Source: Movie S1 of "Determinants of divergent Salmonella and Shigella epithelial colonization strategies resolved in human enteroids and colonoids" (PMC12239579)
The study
The authors infect human enteroids and colonoids (cultures grown from intestinal stem cells) with Salmonella Typhimurium or Shigella flexneri, wild type or mutant, and use live microscopy to compare how the two bacteria interact with non-transformed epithelium.

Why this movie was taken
It belongs to an assay that tracks the movement of single bacteria at the bottom plane of enteroids after injection into the lumen. Four grey-scale panels: top row, Salmonella ΔfljBfliC (no flagella) at 0 min (left) and 72 min (right) post-infection (p.i.); bottom row, Shigella wild type (naturally without flagella) at 0 min (left) and 107 min (right) p.i. The bright signal is bacterial fluorescence, in this assay a constitutive mCherry reporter (prpsM-mCherry); host cells are not labelled. Wide-field imaging, 20 frames 500 ms apart; the printed clock runs from 0 to 9 sec. White arrowheads in the top right panel were added by the authors. The scale bar length is not given in the available text.

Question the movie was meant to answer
How do the individual bacteria of each strain behave at the epithelial surface, early and later after injection?

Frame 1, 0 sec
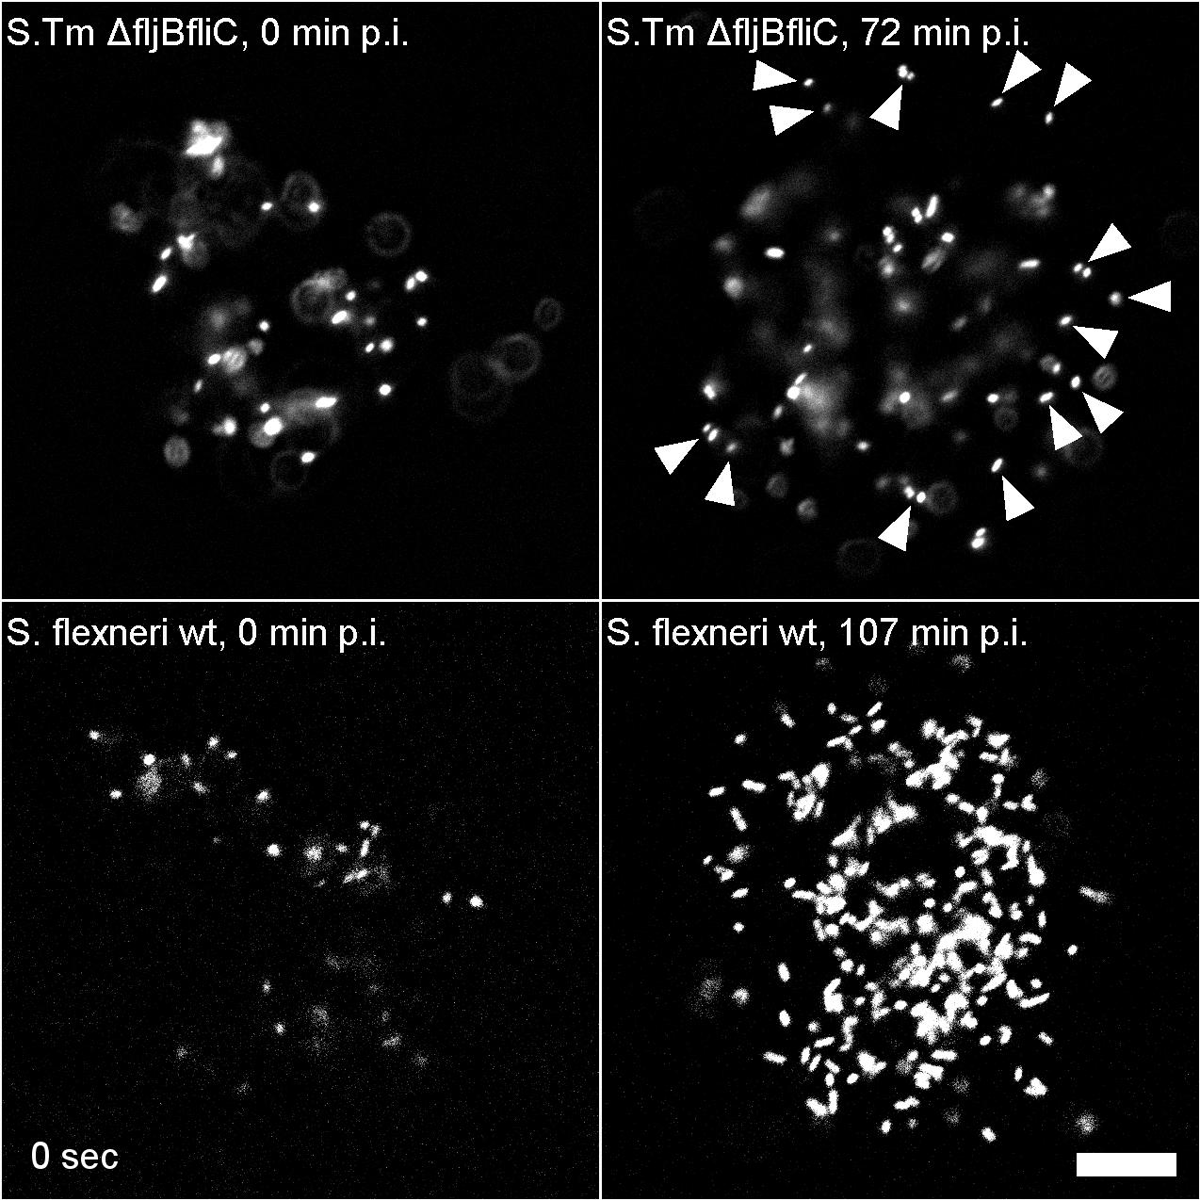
An enteroid is a closed, polarised epithelial sac whose apical surfaces face the lumen, so injected bacteria meet the same side they would meet in the gut. Wild-type Salmonella usually swims to and along this surface with flagella, then docks and invades with its type III secretion system. ΔfljBfliC lacks flagellin, and Shigella has no flagella naturally, so both must reach the epithelium by sinking, Brownian motion or fluid flow; in other work, non-swimming Salmonella sinks to the enteroid floor and still invades there (PMC7844539). Shigella also has a type III system, but it enters human enteroid monolayers poorly from the apical side (PMC6434113). The coming seconds test whether each bacterium drifts freely or is held in place, as expected if it is bound or internalised.

At 0 min, both strains form sparse, scattered populations of mCherry-positive cells; the rings and haze are bacteria outside the focal plane. By 72 min, Salmonella rods and pairs also lie around the periphery, where the arrowheads pick out individuals, probably ones attached to or inside the epithelium. By 107 min, Shigella is far denser, with crowded rods and small clusters. Settling into the lowest part of the lumen probably explains much of this, since a companion movie of the study shows Shigella gathered in one patch at the bottom by 60 min; growth may add to it. Density alone does not show adhesion or invasion: the host cells are unlabelled, and one still frame cannot tell a tethered bacterium from a resting one.

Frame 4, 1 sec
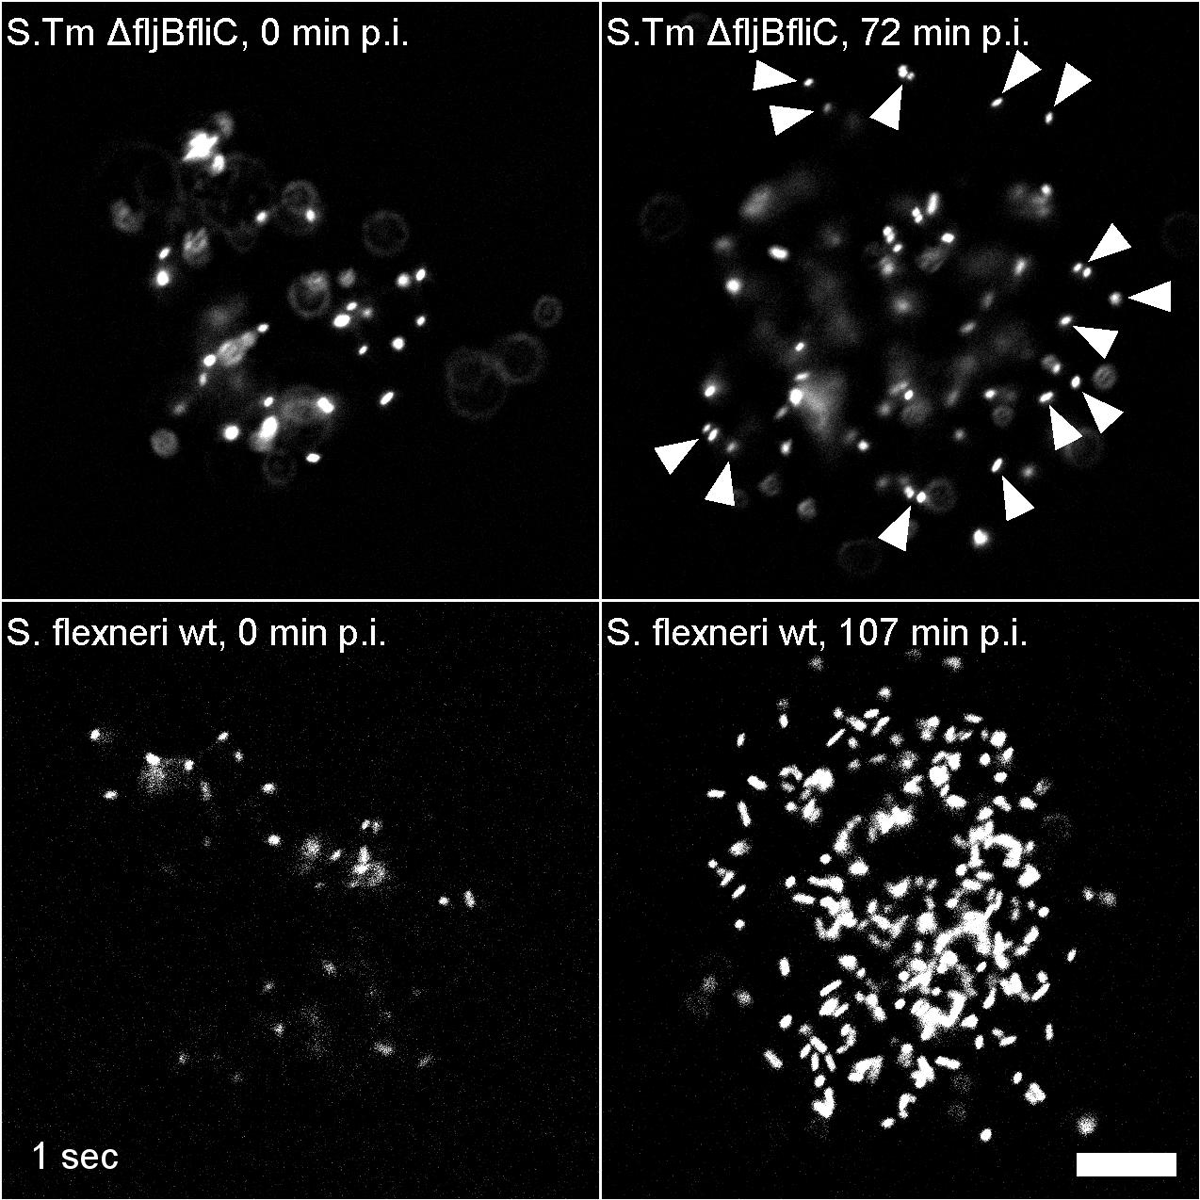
The arrowheaded ΔfljBfliC Salmonella at 72 min are held in place: over little more than a second, each keeps its position and orientation, while several unmarked neighbours toward the enteroid centre shift or turn. Because bacteria in the same field still move, the stillness is not a frozen recording. It supports the earlier suggestion that these cells are docked or internalised, although this view cannot separate the two.

At 0 min, many cells of both strains jiggle and rotate by about half a body length, with neighbours mostly going in different directions. That fits Brownian motion of rods without flagella better than swimming or bulk flow, which would carry neighbours the same way.

At 107 min, many Shigella still tumble and rearrange within the crowd, so abundance at the bottom has not translated into widespread firm attachment. The slowest peripheral Shigella move only a fraction of a body length, but they visibly shift or turn, unlike the arrowheaded Salmonella, so they look slow rather than fixed.

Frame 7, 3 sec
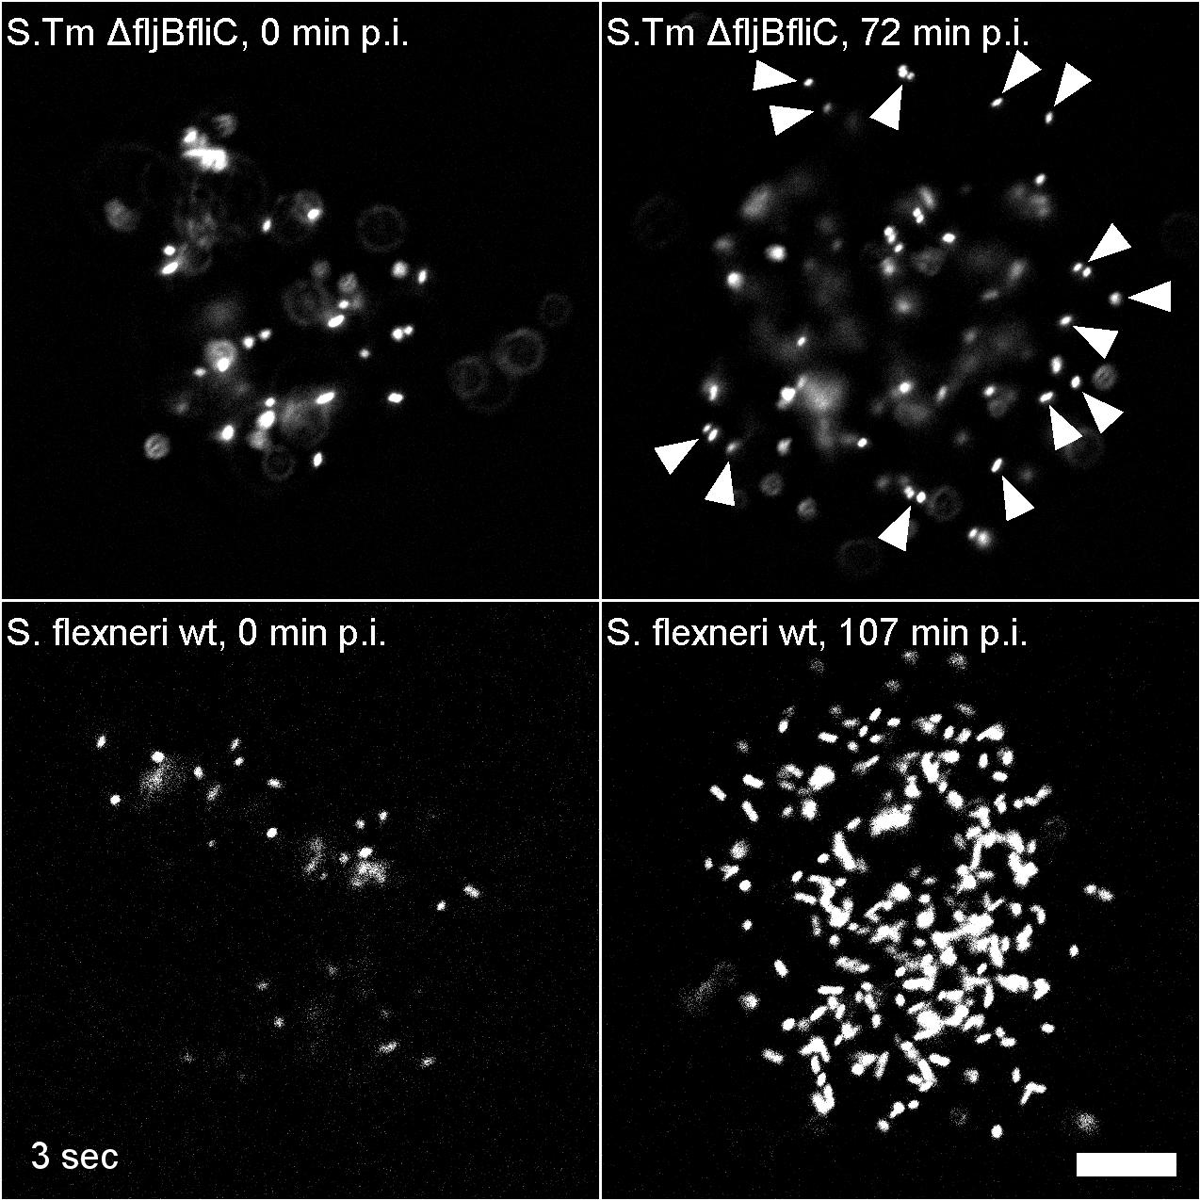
The arrowheaded ΔfljBfliC Salmonella stay pinned through another second or two, keeping both position and long-axis angle while unmarked cells nearer the enteroid centre shift or turn. A free rod of this size should be visibly displaced and reoriented by thermal motion in this time, so the case for physical restraint grows stronger. Docking, entry into a host cell or trapping at the surface could each provide it.

Shigella at 107 min remain mobile: rods turn, pairs change their angle and the crowd rearranges. Isolated peripheral cells also shift or rotate, including the slow ones seen earlier, so none of the cells that can be followed individually behaves like a firmly attached one. The cells with most room still move in small steps, so crowding is not what limits them.

At 0 min, both strains keep wandering by about half a body length. Several neighbouring Shigella at one end move roughly together, hinting at weak local flow added to Brownian motion, whereas others move differently.

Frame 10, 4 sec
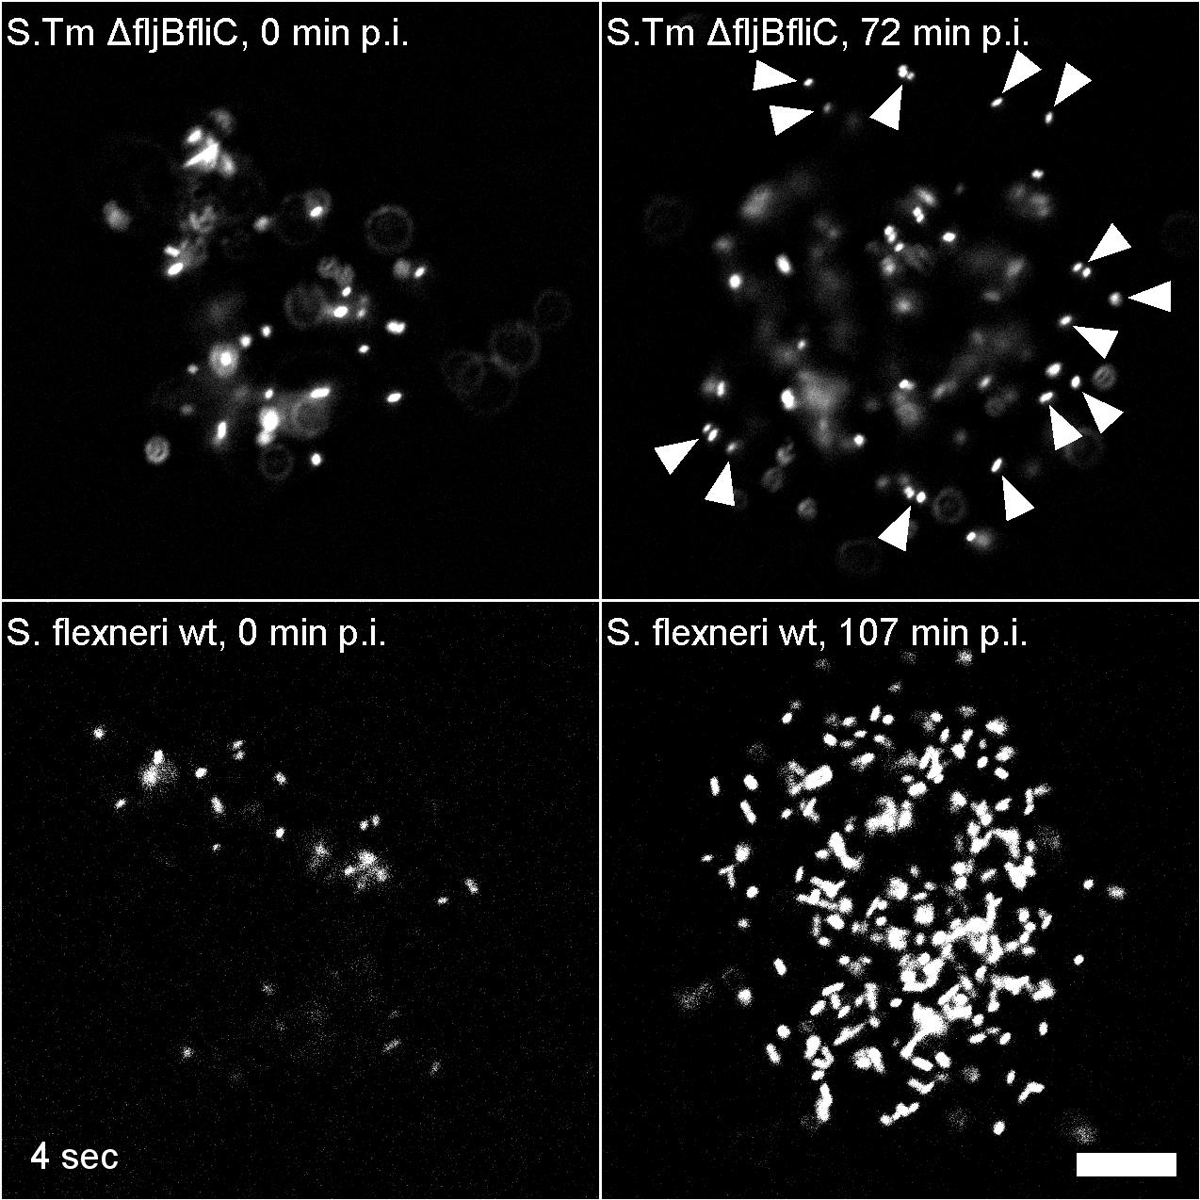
The two bacteria now differ in how much of the population is restrained, rather than in how well they move when free. Each arrowheaded ΔfljBfliC Salmonella again keeps its position and angle, adding to the case for docking or entry. Unmarked cells are a mixture: some toward the enteroid centre also hold still, while others swing to a new angle or blur out of focus. Thermal motion therefore probably lifts free cells away from the bottom plane as well as along it. The still, unmarked cells may be bound too, or only briefly slow.

Shigella at 107 min keep reorienting in and around the crowd. At the sparse edge, two adjacent cells drift apart by about a body length; the inner one comes into sharper focus while the outer stays blurred, so they were separate, loosely held neighbours at different heights. The other edge cells that can be followed also shift or turn, so none yet shows the stillness of the marked Salmonella.

At 0 min, Salmonella rods regroup within a cluster, and neighbouring Shigella take differing paths, which gives little support to a steady flow carrying them all.

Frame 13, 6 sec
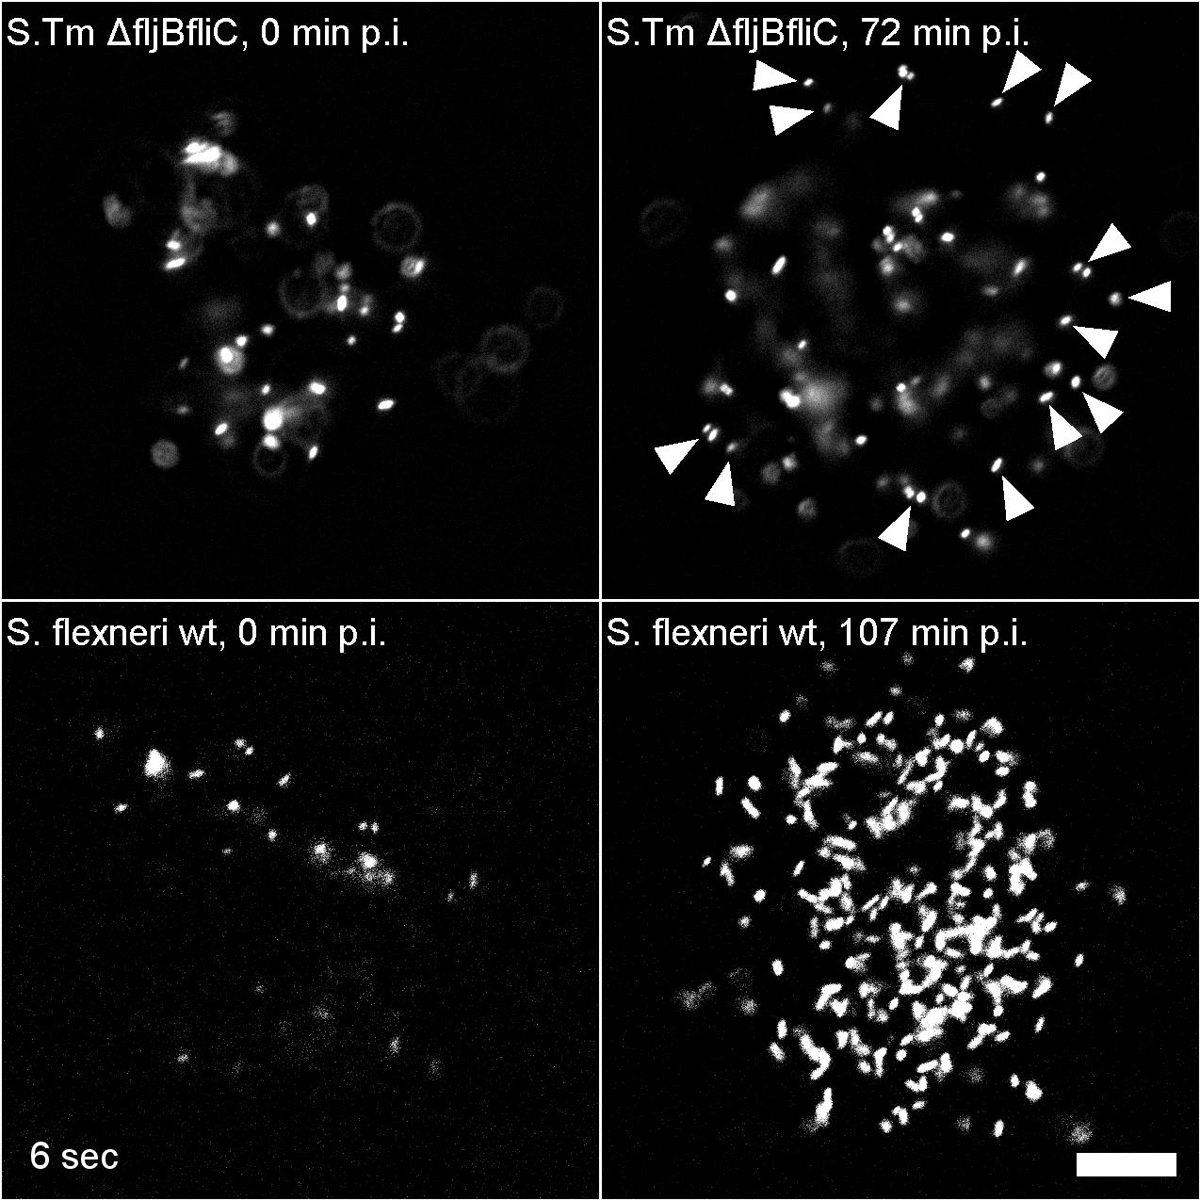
Position at the enteroid's edge does not by itself immobilise Salmonella. Around the periphery at 72 min, the arrowheaded ΔfljBfliC cells still hold their position and angle, and the marked pairs keep their spacing. At least two unmarked edge cells shift slightly over the same period, and a rod nearer the centre swings to a new angle. This favours restraint of individual bacteria, by docking or by entry into a host cell, over unusually still fluid at the rim. The pairs may be recently divided sisters or cells that attached side by side.

At 107 min, Shigella clumps open and re-form as rods turn and change partners, so many look like chance overlaps of free cells rather than bound microcolonies. Peripheral Shigella move less than a body length, but each one followed shifts as well as turns. Loose tethering could allow such small wobbling; firm binding would not.

At 0 min, both strains still wander in differing directions, consistent with Brownian motion.

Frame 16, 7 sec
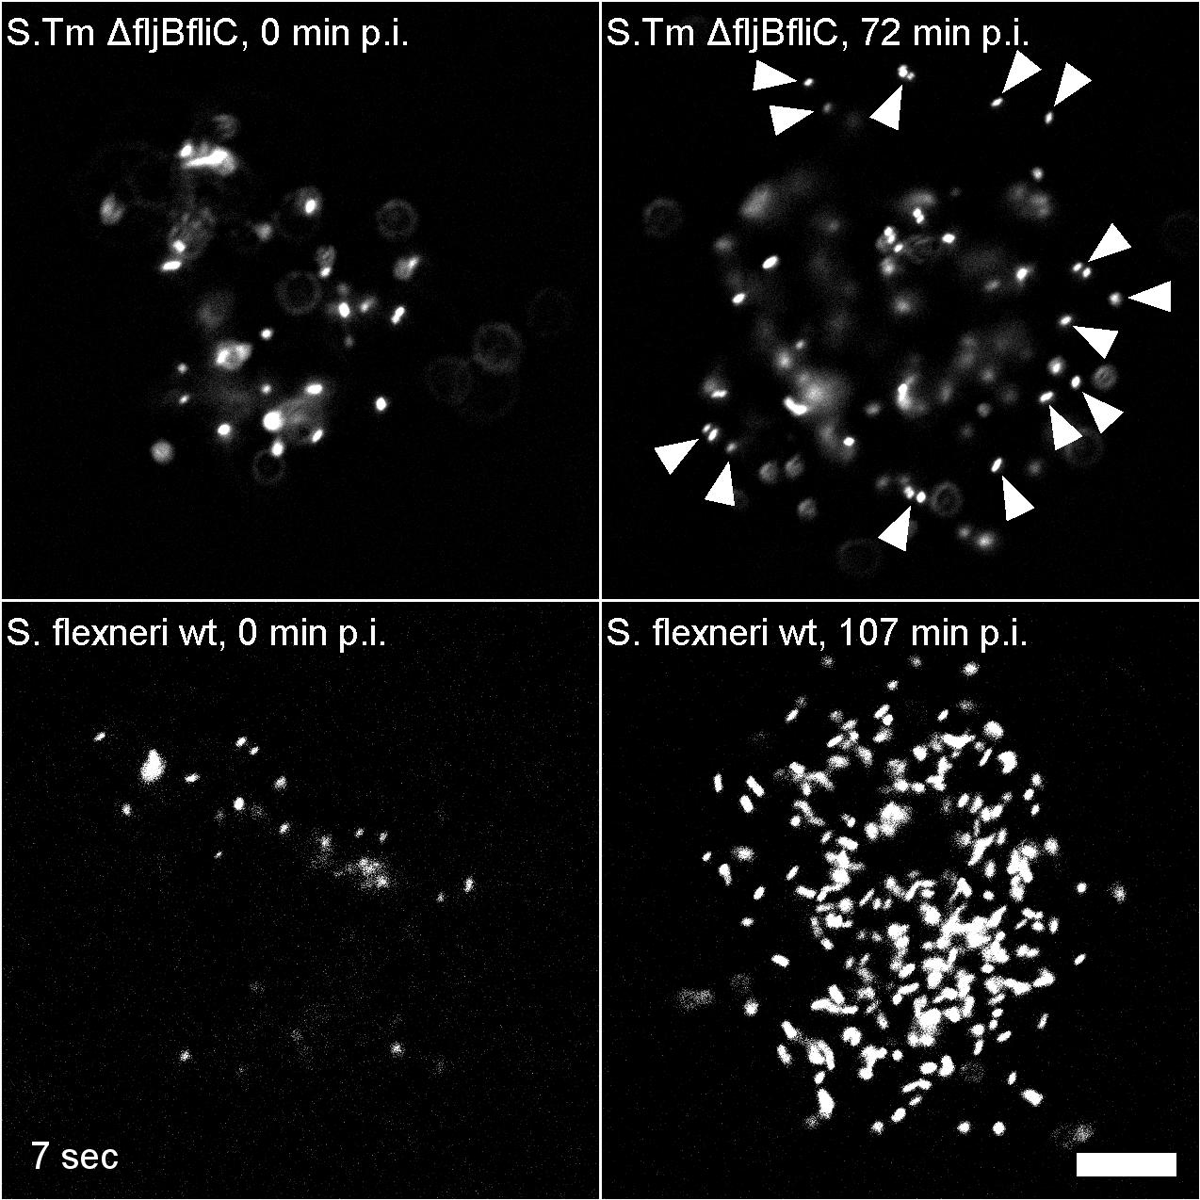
The restrained Salmonella persist while the free fraction keeps exchanging with the fluid above. All arrowheaded ΔfljBfliC cells at 72 min again keep position and angle, now over about seven seconds, too long for a chance pause shared by so many rods. Nearby, an unmarked cell at the enteroid's lower edge fades out of focus and another rod toward the centre shifts and turns. Wild-type levels of restraint cannot be judged here, but flagella are evidently not essential for some cells to become held.

Shigella at 107 min still reshuffle: a rod at the sparse edge swings round almost in place, and clustered rods separate or blur upward. A gap within the crowd persists although the cells bordering it change, so something probably occupies that space. A clump of shed cells in the lumen is the likeliest candidate, because in a companion movie dark clumps leave similar holes in pooled Shigella; a bulging epithelial cell is another. Edge rods that keep roughly the same angle still change place slightly, so they are not held as the Salmonella are.

At 0 min, some Shigella at opposite ends of the group drift toward each other, again arguing against one uniform flow, and Salmonella still jiggle.

